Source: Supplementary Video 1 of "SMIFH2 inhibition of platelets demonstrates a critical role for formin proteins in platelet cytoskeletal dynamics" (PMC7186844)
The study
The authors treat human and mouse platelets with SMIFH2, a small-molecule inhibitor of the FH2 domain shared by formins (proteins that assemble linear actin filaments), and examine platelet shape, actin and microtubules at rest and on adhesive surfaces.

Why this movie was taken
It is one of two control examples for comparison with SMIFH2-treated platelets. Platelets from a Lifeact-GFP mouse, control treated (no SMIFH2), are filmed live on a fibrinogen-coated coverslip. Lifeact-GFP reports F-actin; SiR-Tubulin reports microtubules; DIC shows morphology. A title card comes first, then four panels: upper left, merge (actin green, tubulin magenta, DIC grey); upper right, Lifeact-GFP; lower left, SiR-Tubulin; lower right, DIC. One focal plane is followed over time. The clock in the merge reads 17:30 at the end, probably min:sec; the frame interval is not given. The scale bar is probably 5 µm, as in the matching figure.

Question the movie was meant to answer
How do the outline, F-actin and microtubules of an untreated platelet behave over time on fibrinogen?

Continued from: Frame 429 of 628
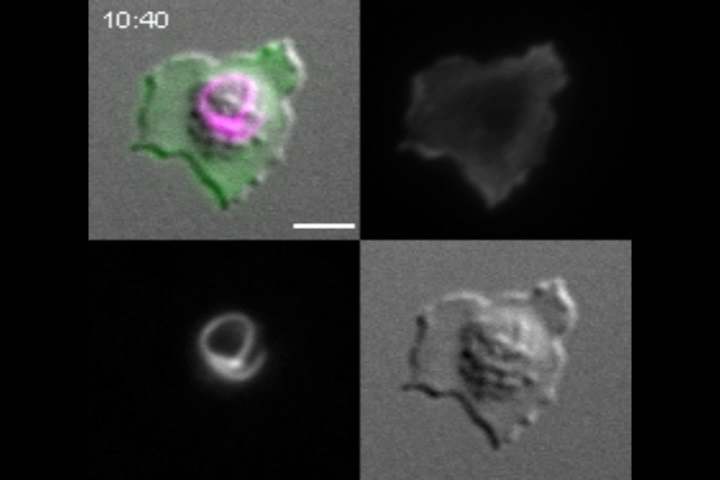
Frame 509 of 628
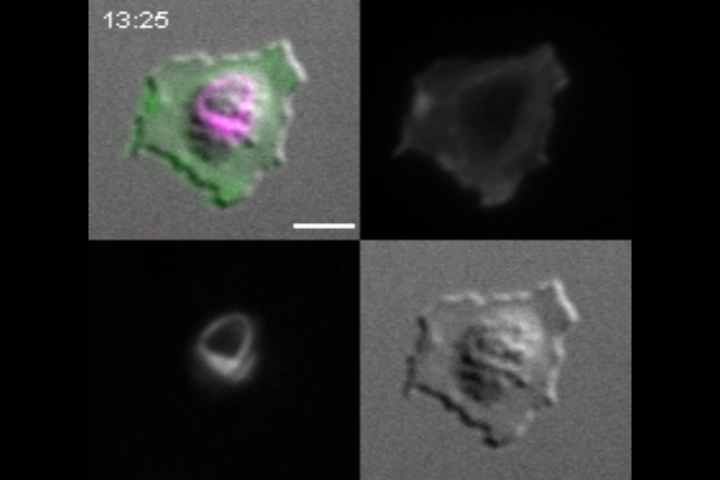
The platelet holds a nearly constant spread area while patches of assembling F-actin travel along its edge and push it out as they go. A Lifeact-rich patch brightens on the concave border between the two pointed corners, which advances to almost straight by 12:00-12:30. Between about 12:15 and 13:05 the patch slides along this border to one corner; behind it the border falls back by 13:00, and that corner becomes a blunt, actin-positive lobe by 13:25. My earlier picture of a border simply held taut was therefore too static: moving actin assembly probably competes there with membrane or actomyosin tension. Elsewhere, shallow notches fill, making the outline more polygonal. On one flank, an actin-rich margin at 13:00 is followed by a patch just inside the edge, probably a ruffle folding back.

Weak Lifeact signal increasingly surrounds a dark centre, perhaps as circumferential actin, although the thick body may lie above focus; stress fibres are still absent.

The microtubule coil becomes more triangular, and its hook draws in against the bright base. Further tightening is likely, though loss of the hook's tip from focus or some depolymerisation is possible. The coil remains central and does not follow the edge.

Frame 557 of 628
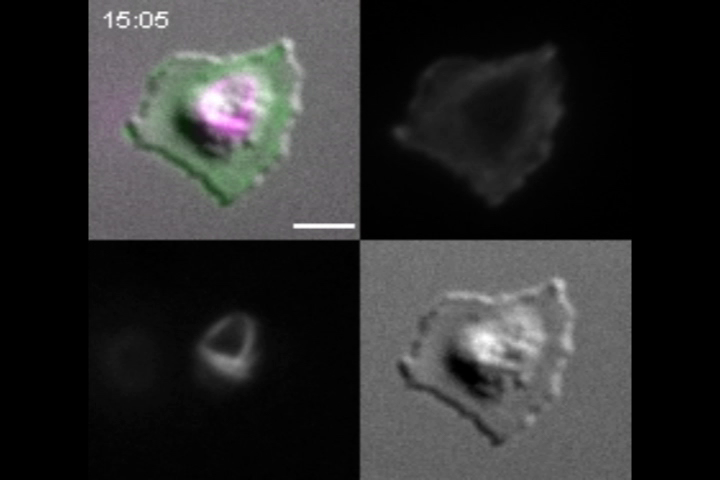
The platelet keeps its spread area roughly constant while actin patches running along its margin reshape the corners in turn. By 13:45 the Lifeact patch just inside one flank is gone and the margin there is smoothly convex, fitting a ruffle that has settled or disassembled. A second patch then runs along the border between the pointed corners from about 13:55, and the blunt lobe sharpens by 14:15 as it arrives. This could be a push at the tip, or retraction on either side of it under actomyosin tension.

One of the corners I called fixed first blunts. A Lifeact patch on the adjoining flank at 14:10-14:25 moves along the edge into it and becomes an actin-positive spike by about 14:45, which thickens by 15:05. The corner's anchorage is therefore renewable rather than permanent, and the spike probably grows from actin delivered or triggered along the margin.

Weak circumferential Lifeact signal persists around the dark centre, without stress fibres. The coil stays compact and triangular, its hook now barely distinct from the base.

The sudden steep relief over the body at 15:05 probably belongs to a passing platelet, seen edge-on beside the cell at 15:00, rather than to body rounding.

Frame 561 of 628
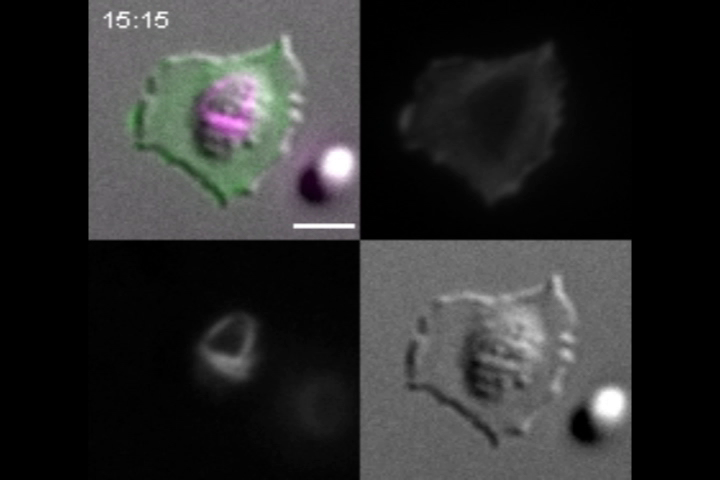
The platelet is rebuilding its corners within seconds while its overall spread area and microtubule coil stay put. The bright actin at the spike does not stay there: by 15:15 it has moved back up the flank it came along and forms a Lifeact-positive crescent on the margin, leaving a broader corner. This reversal makes a travelling front of branched-actin assembly likelier than a fixed bundle, although a sliding fold could look similar. Meanwhile another corner sharpens into a narrow point, and the flank below it shows discrete short projections, either new microspikes or small ruffles. The long edge nearest the spike's old site looks scalloped at 15:10 and becomes smoothly concave by 15:15, consistent with membrane under tension between two adhesions.

The steep body relief at 15:05 did come from a passing platelet: it crosses the cell, lies beyond the flank by 15:15 with its own SiR-Tubulin haze, and leaves a granular body with soft relief. Its passage coincides with the edge changes, but such cycling was already under way, so no trigger can be inferred.

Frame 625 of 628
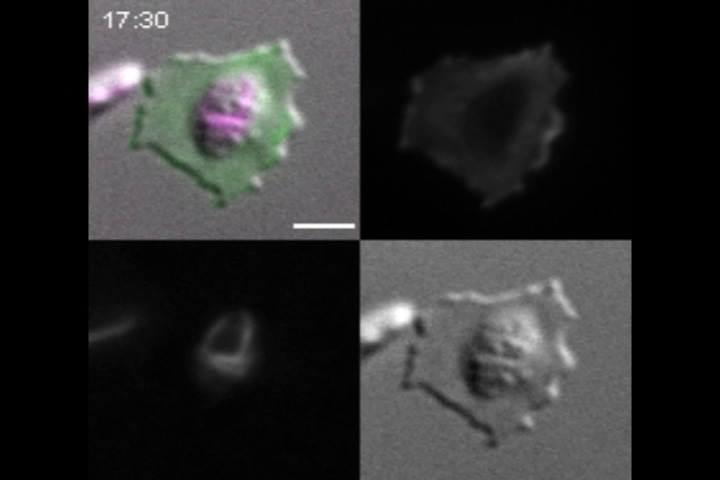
The platelet ends the recording as a stably spread cell whose edge still turns over. The Lifeact-GFP crescent runs farther up its flank and fades after about 15:30, while a new patch lights the opposite flank, moves inward and along the edge by 15:55, and fades by 16:45. That path fits a ruffle folding back, or another travelling burst of assembly. Another corner blunts by 16:20, and a transient Lifeact-positive fold rises beside it at 17:05. By 17:30 a wavy Lifeact band lines the flank where the patch had travelled, now scalloped by short projections. Repeated bursts there suggest locally renewed, probably Arp2/3-driven assembly, while the long edge between the pointed corners, so active earlier, now stays nearly straight.

The microtubule coil remains a compact, central triangle. Its SiR-Tubulin signal has fallen smoothly by about three quarters since 1:20. That steady decline suits bleaching, with defocus or modest loss possible, and the bundle does not visibly disperse. A platelet arriving edge-on shows its coil as a rod; attachment is unproven.

This control thus spread from filopodia to sheets and folded its marginal band inward, without resolvable stress fibres.

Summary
Integrin αIIbβ3 signalling on fibrinogen is known to drive actin assembly, while a microtubule coil supports the resting disc. At 0:00 the platelet is unspread, with a peripheral coil and diffuse Lifeact-GFP. Filopodia appear by 20 s, and F-actin concentrates into a hub at one pole by 45 s. Webs and sheets then fill between the filopodia, probably through Arp2/3-branched actin, and from about 1:20 the hub separates into discrete foci. These are nearly gone by 5:10, while Lifeact brightens at the margin. By about 8:00-9:00 the sheet surrounds the flattening body and spread area levels off; afterwards F-actin patches travel along the edge, pushing out borders and corners in turn, until 17:30.

The coil does not expand with the sheet. It becomes waisted at about 1:05 and forms two loops by 1:50 with little change in projected length. By 7:55 it is a compact, overlapping ring with one outer arm whose end may be out of focus or open, and later a dimmer central triangle. Actomyosin tension or microtubule sliding could drive this (PMC5860797); neither is measured here.

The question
The movie answers this clearly for one platelet's outline, and partly for its polymers. The outline passes from filopodia (0:45) to mixed spikes and sheets (1:50), then to a broad sheet (7:55) that stays spread but active (17:30). F-actin moves from a polar hub to foci, then to travelling marginal patches and weak circumferential signal; stress fibres are not resolved. Microtubules stay largely bundled and fold inward. SiR-Tubulin signal falls smoothly by about three quarters after 1:20, which suits bleaching but does not exclude some depolymerisation, and the probe may itself stabilise the coil. A platelet in the study's second control movie also passes through filopodia, foci and sheets while its coil folds and dims. In contrast, one SMIFH2-treated platelet stays rounded with blunt, actin-rich protrusions for 30 min. So few cells cannot show variability, and SMIFH2 can also inhibit non-muscle myosin 2A, though with an IC50 near 50 µM (PMC8121067), above the 5 µM used.

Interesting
First, the coil's two loops nest and overlap, suggesting a ring that twists and folds rather than disassembles. I am fairly confident of folding, less so of twisting or of the outer arm staying closed. Three-dimensional super-resolution imaging could trace contour length and crossings; blebbistatin and kinesin or dynein inhibitors could separate tension from sliding.

Second, Lifeact foci gather around the body and vanish as the margin brightens. They may be nodules whose actin is recycled into sheets, but several sites stay occupied for more than two minutes, against a published median nodule lifetime of 22 s (PMC4458878); confidence is low to moderate. Faster TIRF with vinculin and Arp2/3 labels, WASp-deficient platelets, and photoactivatable actin would test identity, rebuilding in place and transfer.

Third, marginal F-actin patches travel along the edge over tens of seconds. One runs down a flank to a corner, becomes a spike and then runs back (14:10-15:30); others cross the border between two corners (12:15-13:05 and 13:55-14:15). I am confident of the movement, less of its cause. It may be a wave of branched-actin assembly or a sliding membrane fold. Edge kymographs in many platelets, with Arp2/3, integrin and membrane labels and an Arp2/3 inhibitor, could distinguish these.

